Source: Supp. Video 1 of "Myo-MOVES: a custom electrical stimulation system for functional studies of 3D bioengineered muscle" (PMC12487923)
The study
The authors build a stimulator with graphite electrodes that fits a 24-well plate, plus a selector for choosing which wells receive pulses, and test it on 3D skeletal muscle tissues made from immortalised human muscle precursor cells (healthy control or Duchenne patient). Which line is filmed here is not stated. Cells in a fibrin/Matrigel hydrogel are cast around two flexible PDMS pillars and differentiated for at least 7 days.

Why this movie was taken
It is a representative recording of one tissue during electrical stimulation inside the device. Imaging is brightfield, with no fluorescent marker; grey levels show only transmitted light. Such recordings follow the position of a PDMS pillar, from which force is calculated. Pulses in the study are typically 10 V, 1 ms, monophasic square waves. Single panel; scale bar 200 µm; no clock is printed and the frame interval is not stated.

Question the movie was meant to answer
Does anything in the field move during stimulation, and if so, with what size, direction and time pattern?

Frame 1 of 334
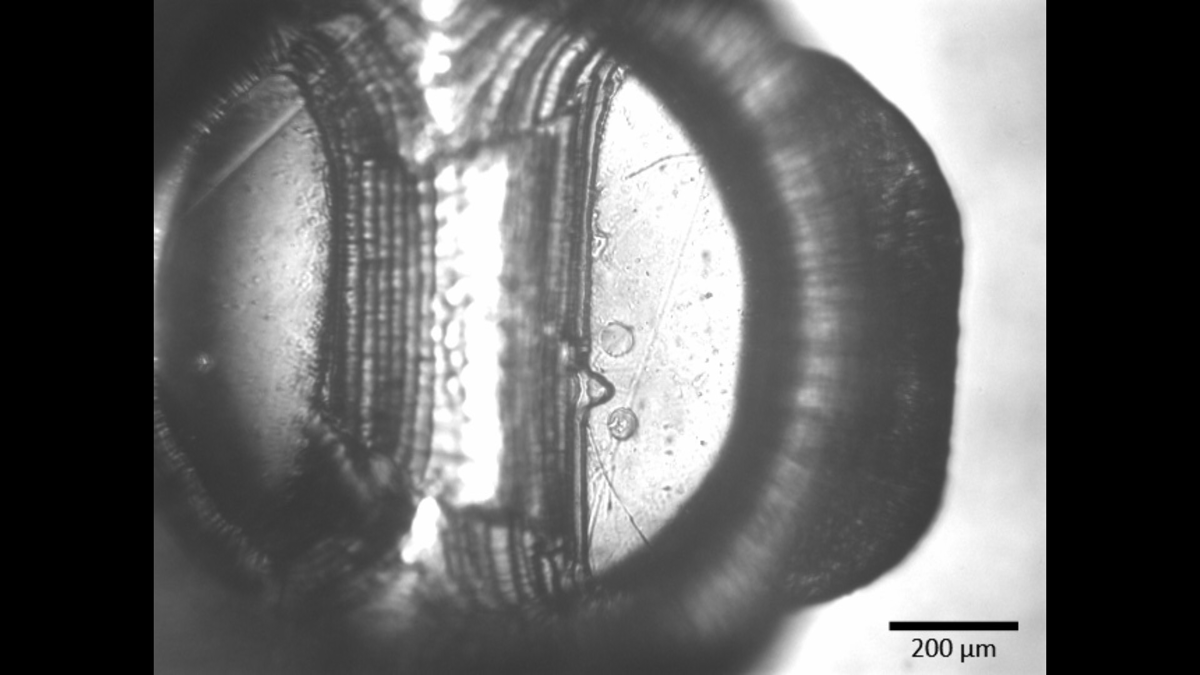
This engineered human skeletal muscle works as a force gauge. Muscle precursor cells in a fibrin/Matrigel gel compact it between two flexible PDMS pillars, then fuse into multinucleated myotubes that pull on both. In such tissues, a pulse depolarises the myotube membrane, calcium leaves the sarcoplasmic reticulum, and myosin pulls on actin. The pillars bend inward, then spring back as calcium is pumped away and tension falls. The experiment asks whether pulses evoke this cycle. At 1 Hz, separate twitches would be expected; at 50 Hz, twitches should fuse into a sustained tetanus.

The tissue is probably the thick, opaque mass curving around one pillar, with a smooth outer edge against the medium; dense cells and matrix would block the light this way. That rounded border fits a gel already compacted by cell traction, so the pillar probably carries resting tension. The ridged structure is most likely PDMS: its lines lie roughly 20 µm apart, far too coarse for sarcomeres, which repeat every 2–3 µm. Individual myotubes cannot be resolved here, nor can the healthy or Duchenne origin be judged. One frame cannot distinguish rest from contraction, so this pillar position serves only as a provisional reference.

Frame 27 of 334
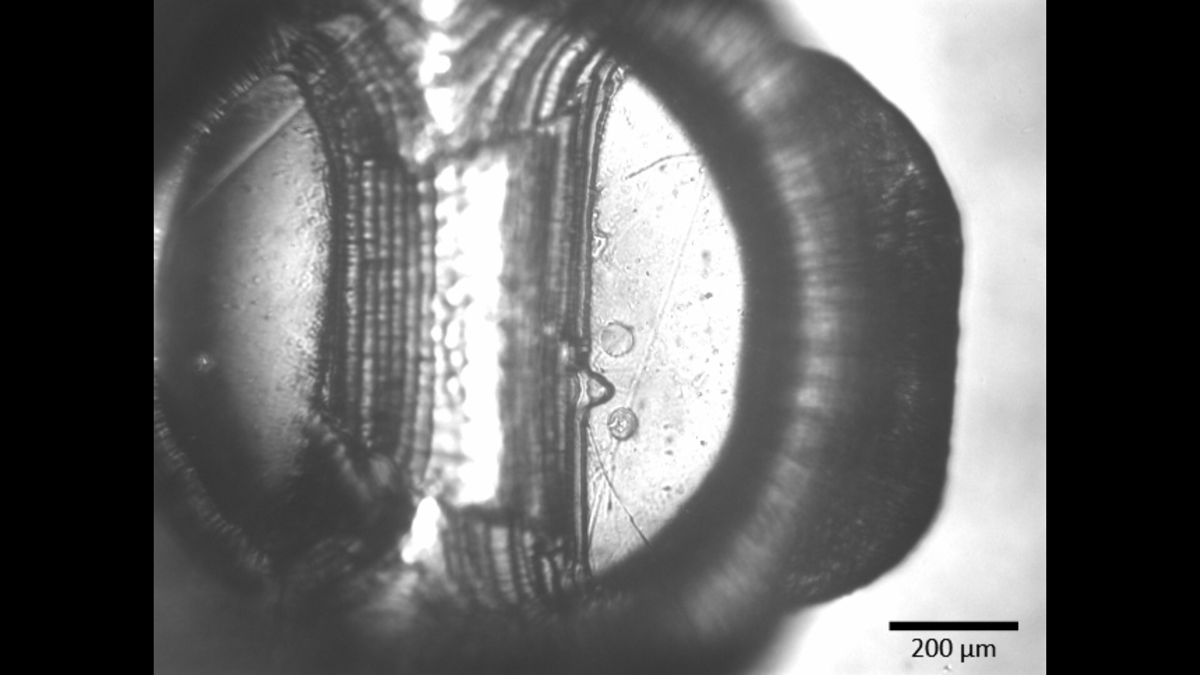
The muscle tissue holds steady over this interval, with no visible shortening or relaxation. Its outer edge against the medium, the inner border around the pillar and the fine texture within it stay within about 0.2 µm in every frame, and so do the ridges of the pillar. The tension in the tissue and the elastic recoil of the bent PDMS therefore stay balanced, and no brief twitch comes and goes between the frames.

This is probably rest before the first effective pulse, with passive matrix tension and baseline cell traction carrying the load. A companion recording of the same tissue, made at 1 Hz, begins with a similar still lead-in and almost the same pillar position, which argues against a tetanus already at its plateau here. The stillness does not show that the myotubes are unresponsive, and by itself says nothing about 1 Hz or 50 Hz.

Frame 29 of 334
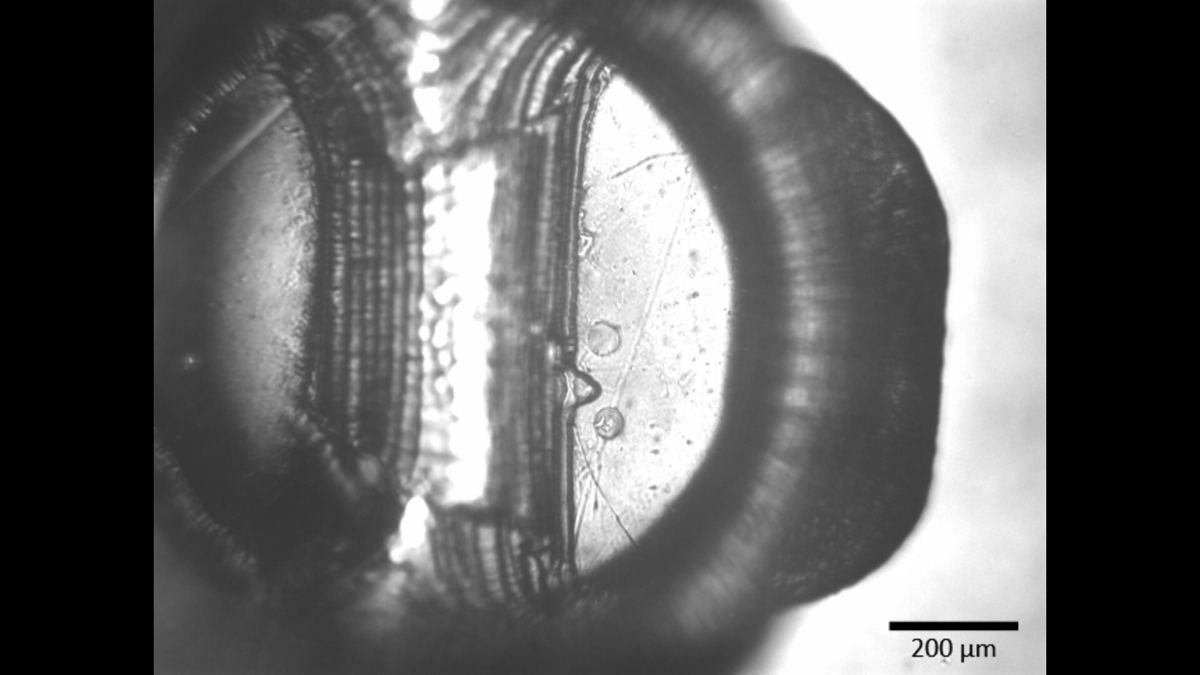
The muscle tissue now contracts and pulls the pillar inward. The tissue's outer edge, the pillar ridges and the specks on the pillar all shift together by about 21 µm, away from the tissue's rounded free end and so presumably toward the opposite pillar. Only about 6 µm of this comes in the first frame step and 15 µm in the second, so tension is building quickly. The excursion is not uniform: the tissue's inner border follows by about 18 µm, and the blurred tissue flanks beside the pillar, which lie out of focus, by only about 10 and 17 µm. That fits a flexible pillar bending, with other depths moving less, better than a shift of the whole stage.

The wrap of tissue around the pillar narrows by less than 1%, so it is mostly carried along; the shortening probably occurs in myotubes spanning the gap, out of view. Underneath, a pulse has probably released calcium and set myosin pulling, though no pulse marker is visible. The earlier still position now looks like rest rather than a tetanic plateau. Onset alone cannot separate a 1 Hz twitch from a rising tetanus: in the companion 1 Hz recording the same tissue also moves about 20 µm in its first two steps. Relaxation or further rise will decide.

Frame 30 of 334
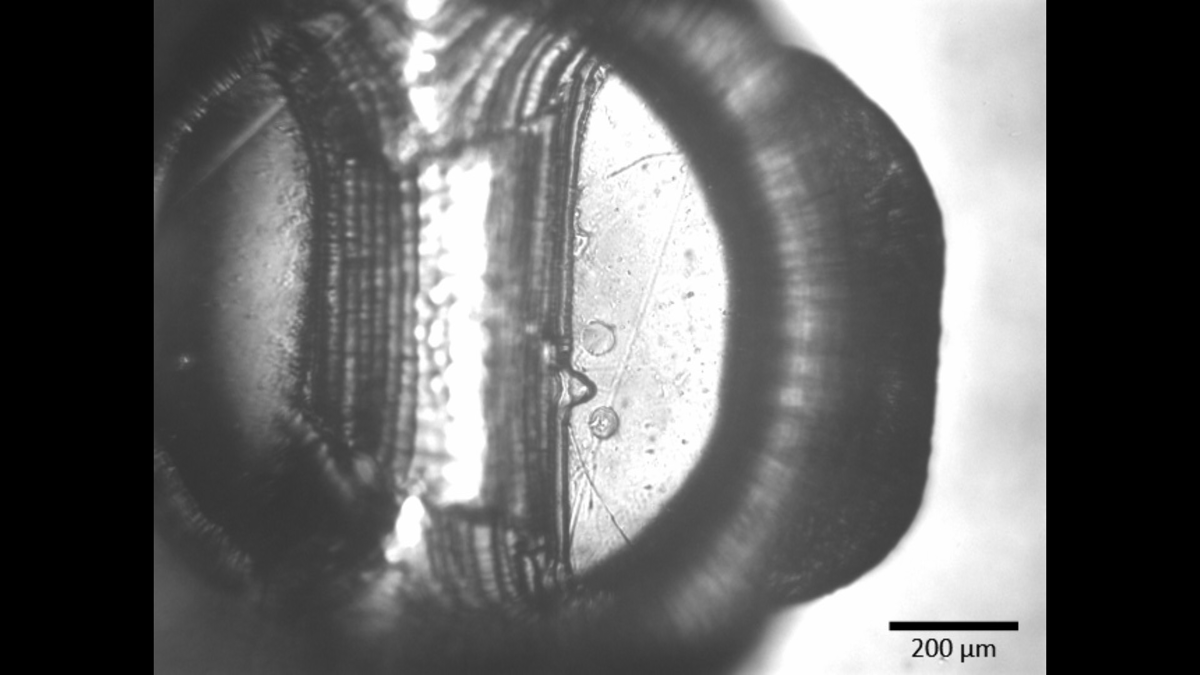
The muscle tissue is still shortening and bending the pillar further inward, but more slowly. The tissue's outer edge, its inner border and the specks on the pillar move together by another 6–8 µm, about half of the preceding step, bringing the total excursion to about 29 µm from rest. Pillar displacement, and so the force on it, has therefore risen slowly, then fast, then slowly again.

This slowing shows that the fastest part of the rise is over. As the PDMS bends, its recoil grows, and the myosin heads must work against a rising load. Calcium release from the first pulse may also already be waning, with reuptake into the sarcoplasmic reticulum beginning to limit cross-bridge formation. The wrap around the pillar again nearly keeps its width, supporting the view that it is carried along by myotubes shortening elsewhere.

No return has begun. In the companion 1 Hz recording, this tissue's largest single twitch peaks at about 26 µm. The pull has just passed that, a first hint that more than one pulse is acting, though a somewhat stronger twitch is not yet excluded.

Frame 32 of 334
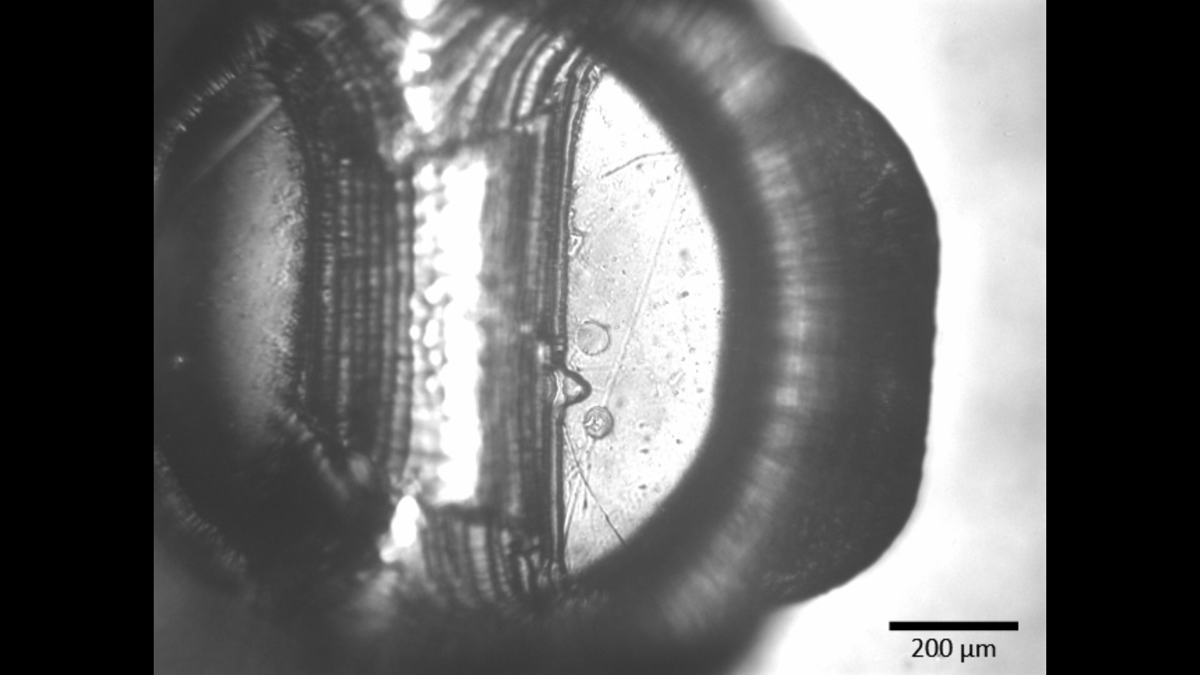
The muscle tissue is still shortening and bending the pillar further inward, but each step is smaller than the last. The tissue's outer border and the specks on the pillar travel by nearly 5 and then nearly 4 µm, after almost 8 µm in the step before; the inner border moves slightly less. Total excursion is now about 37–38 µm from rest.

Myosin cross-bridges are still producing more force than the increasingly bent PDMS returns, with calcium probably high enough to keep thin filaments active. The gap is closing as recoil grows, so the rise decelerates smoothly. Stretch of the matrix and other elastic elements in series could also delay force reaching the pillar.

The size of the pull now speaks to frequency. In the companion 1 Hz recording, the same tissue's twitches stop at about 23–26 µm and turn back within three or four frames. Here the tissue has gone about 40% further without turning, so closely spaced pulses are probably summing towards a tetanus. In other engineered human muscle, raising the stimulation frequency likewise fuses twitches into a stronger contraction [PMC4337710].

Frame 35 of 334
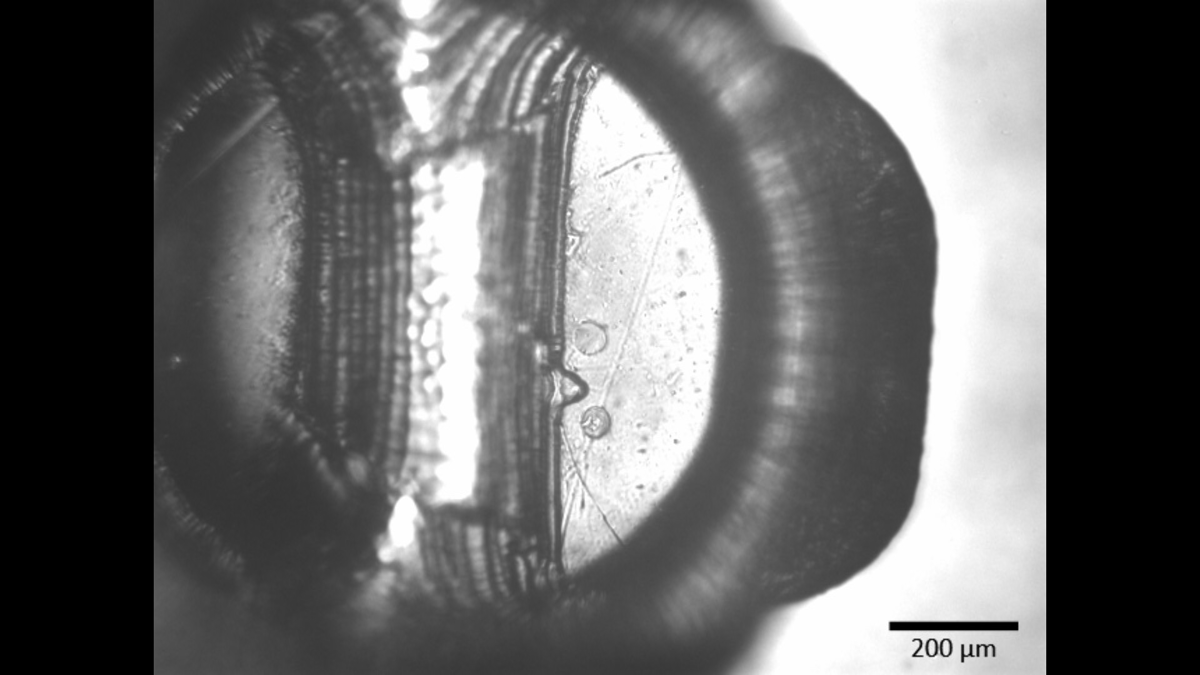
The muscle tissue is nearing a force plateau: it still bends the pillar inward, but only barely. The tissue's outer border and the specks on the pillar move together by about 4 µm over three frame steps, shrinking from nearly 2 µm to about 1 µm per step, and the inner border by slightly less. Total excursion reaches about 41–42 µm. The smooth deceleration seen in the last steps simply continues.

Myosin pull and PDMS recoil are probably almost balanced, with calcium still high enough to keep cross-bridges cycling. Slow stretch of matrix and other series elements could account for the last creep.

No recoil appears, so relaxation has not begun. In the companion 1 Hz recording, a twitch of this tissue is already well into relaxation by this stage, having fallen by about a third or more. A smooth rise past twitch size into a plateau, without ripples, therefore favours a fused tetanus, provided both recordings share a frame rate. Whether the tissue holds or releases this tension remains the deciding test.

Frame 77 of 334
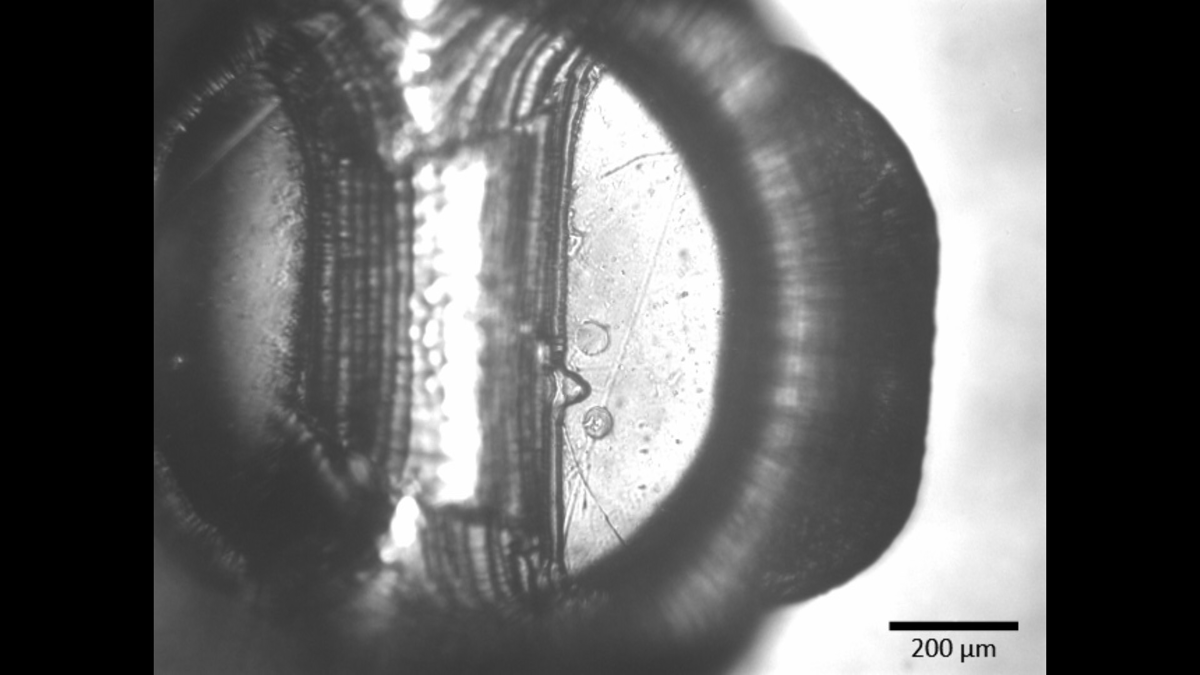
The muscle tissue reaches its peak pull and then starts to lose tension. The specks on the pillar and the tissue's outer border creep inward by another 2 µm to a peak of about 43.5 µm around frame 41, stay within 1 µm of it until about frame 50, then drift steadily back toward rest. By now about 5 µm has been given up, leaving roughly 88% of the peak excursion. The rise took about six frames to reach 90% of peak, so the pull has lasted far longer than it took to build.

This sustained contraction is a fused tetanus rather than a single twitch. The same tissue at 1 Hz, in the companion recording, falls to half its twitch within about five frames of the peak and never exceeds 26 µm. The recording therefore fits the 50 Hz condition. Repeated pulses are probably releasing calcium faster than the sarcoplasmic reticulum can clear it, so myosin cross-bridges keep cycling against the PDMS recoil.

The yielding, about 0.15 µm per frame, is slow but well resolved. It could reflect early fatigue, less calcium release per pulse, or creep in the matrix. A contracture that outlasts the pulses is less likely but not excluded, since pulse timing is invisible.

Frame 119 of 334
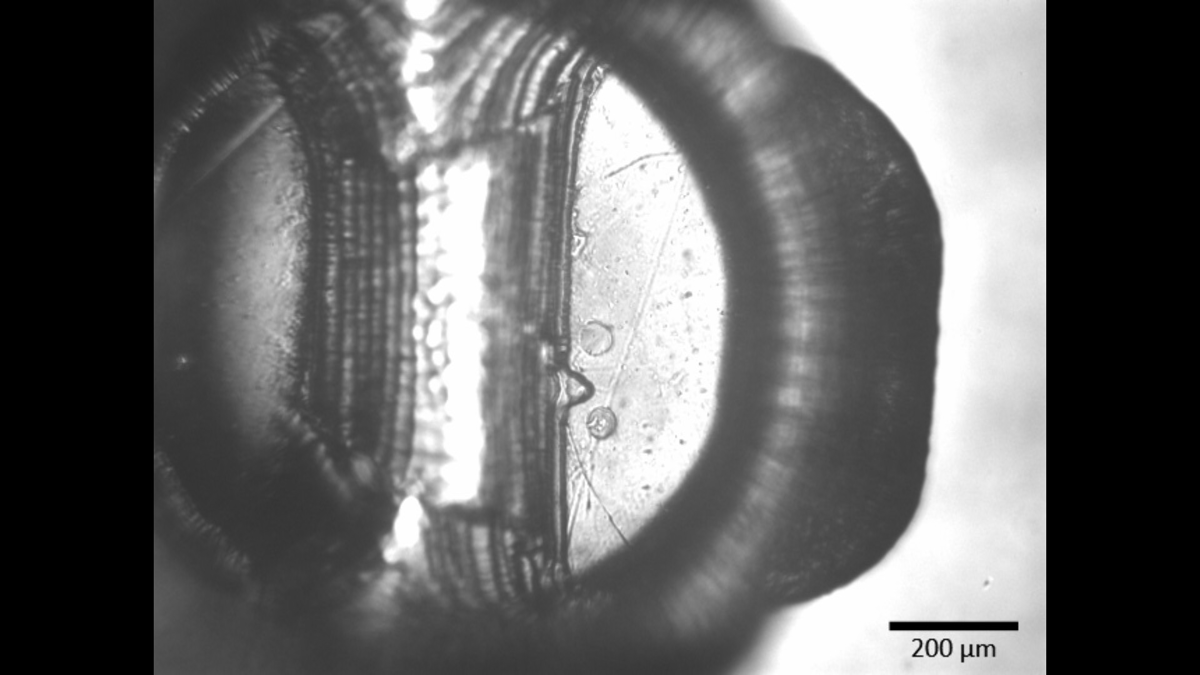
The muscle tissue is slowly losing tension while still contracted. The tissue's outer border and the specks on the pillar drift together by about 6 µm back toward rest over 42 frames, gradually and without an abrupt step; the inner border drifts by about 5 µm. The pillar has recovered about a quarter of its peak excursion. The yielding seen in the last note was therefore the start of a sustained trend.

At about 0.14 µm per frame, against up to 15 µm per frame during the rise, this looks like a sagging tetanus rather than release. Stimulation probably continues, while each pulse frees less calcium, some myotubes fail to fire, or accumulating phosphate weakens cross-bridges; lower calcium release and rising phosphate are both established contributors to fatigue in other muscle [PMC3518787]. Matrix creep in series with the myotubes could also let the PDMS recoil; pillar position alone cannot separate these causes. The wrap nearly keeps its width, so it is still mostly carried along.

A very slow relaxation after the pulses ended is unlikely, because in the companion 1 Hz recording this tissue loses up to 4 µm per frame when it relaxes. A sudden, faster recoil later would settle the point.

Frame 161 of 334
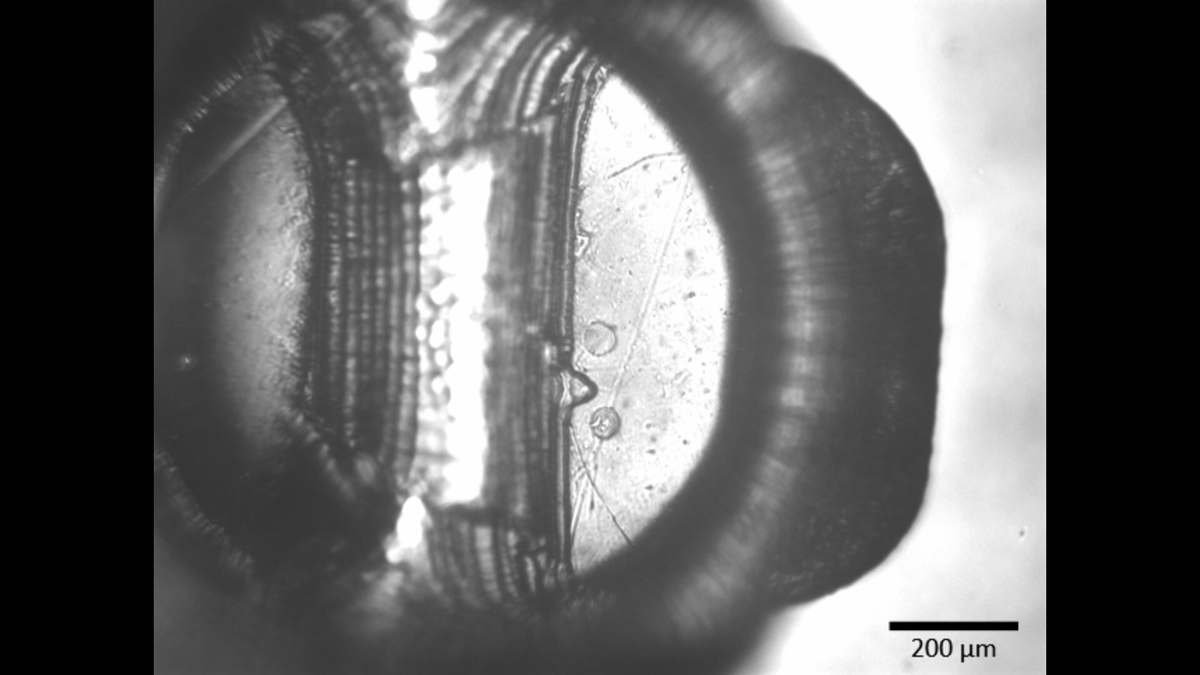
The muscle tissue is still contracted but keeps losing tension. The tissue's outer border and the specks on the pillar move together by about 5 µm toward rest over 42 frames, with no abrupt step and no twitch ripple larger than about 0.2 µm. The pillar has now recovered a little over a third of its peak excursion, so roughly two-thirds of the active displacement remains.

The pace is easing slightly, from about 5.8 to 5.3 µm per equal interval, but the share lost is the same: about 15% of the remaining displacement each time. A loss in proportion to what is left could arise if myotubes fail or weaken at a constant rate, with less calcium released per pulse or weaker cross-bridges. Viscoelastic creep in the matrix could also decelerate in this way, so the shape of the decline does not choose between active fatigue and passive yielding.

The smooth, sagging plateau still fits a fused tetanus at 50 Hz. The fast recoil expected when pulses stop has not appeared.

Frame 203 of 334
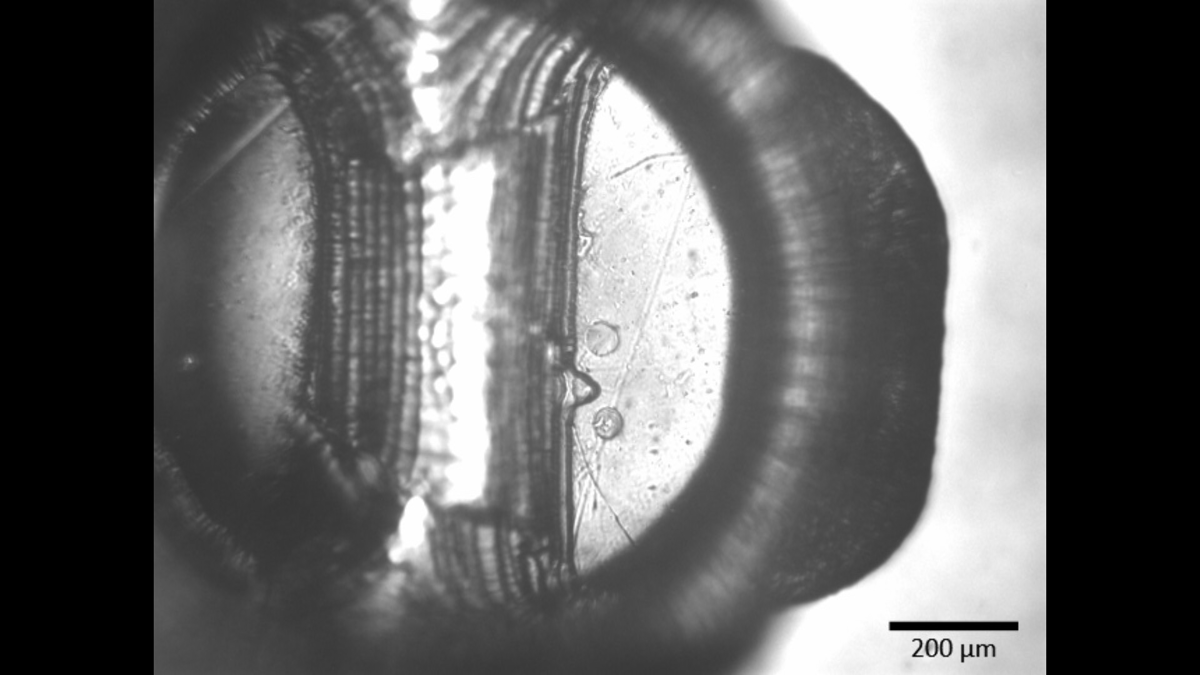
The muscle tissue is still contracted and still giving up tension slowly, so the PDMS pillar keeps creeping back toward rest. The tissue's outer border and the specks on the pillar move together by about 4.5 µm over 42 frames, the inner border by nearly 4 µm, without a jump or visible twitch ripple. Nearly half of the peak excursion has now been recovered, leaving a little over half of the active displacement.

The decline is easing in absolute terms, from about 5.8 to 5.3 and now 4.5 µm per equal interval, yet the tissue still loses about 16% of what remains each time. Nothing so far suggests that it is approaching a lower steady force, since the proportional loss would then shrink. Continued pulses acting on tiring myotubes, with less calcium released or weaker cross-bridges, remain a likely explanation, with matrix creep possibly adding to it. No abrupt release has appeared, and the record still fits a sagging fused tetanus.

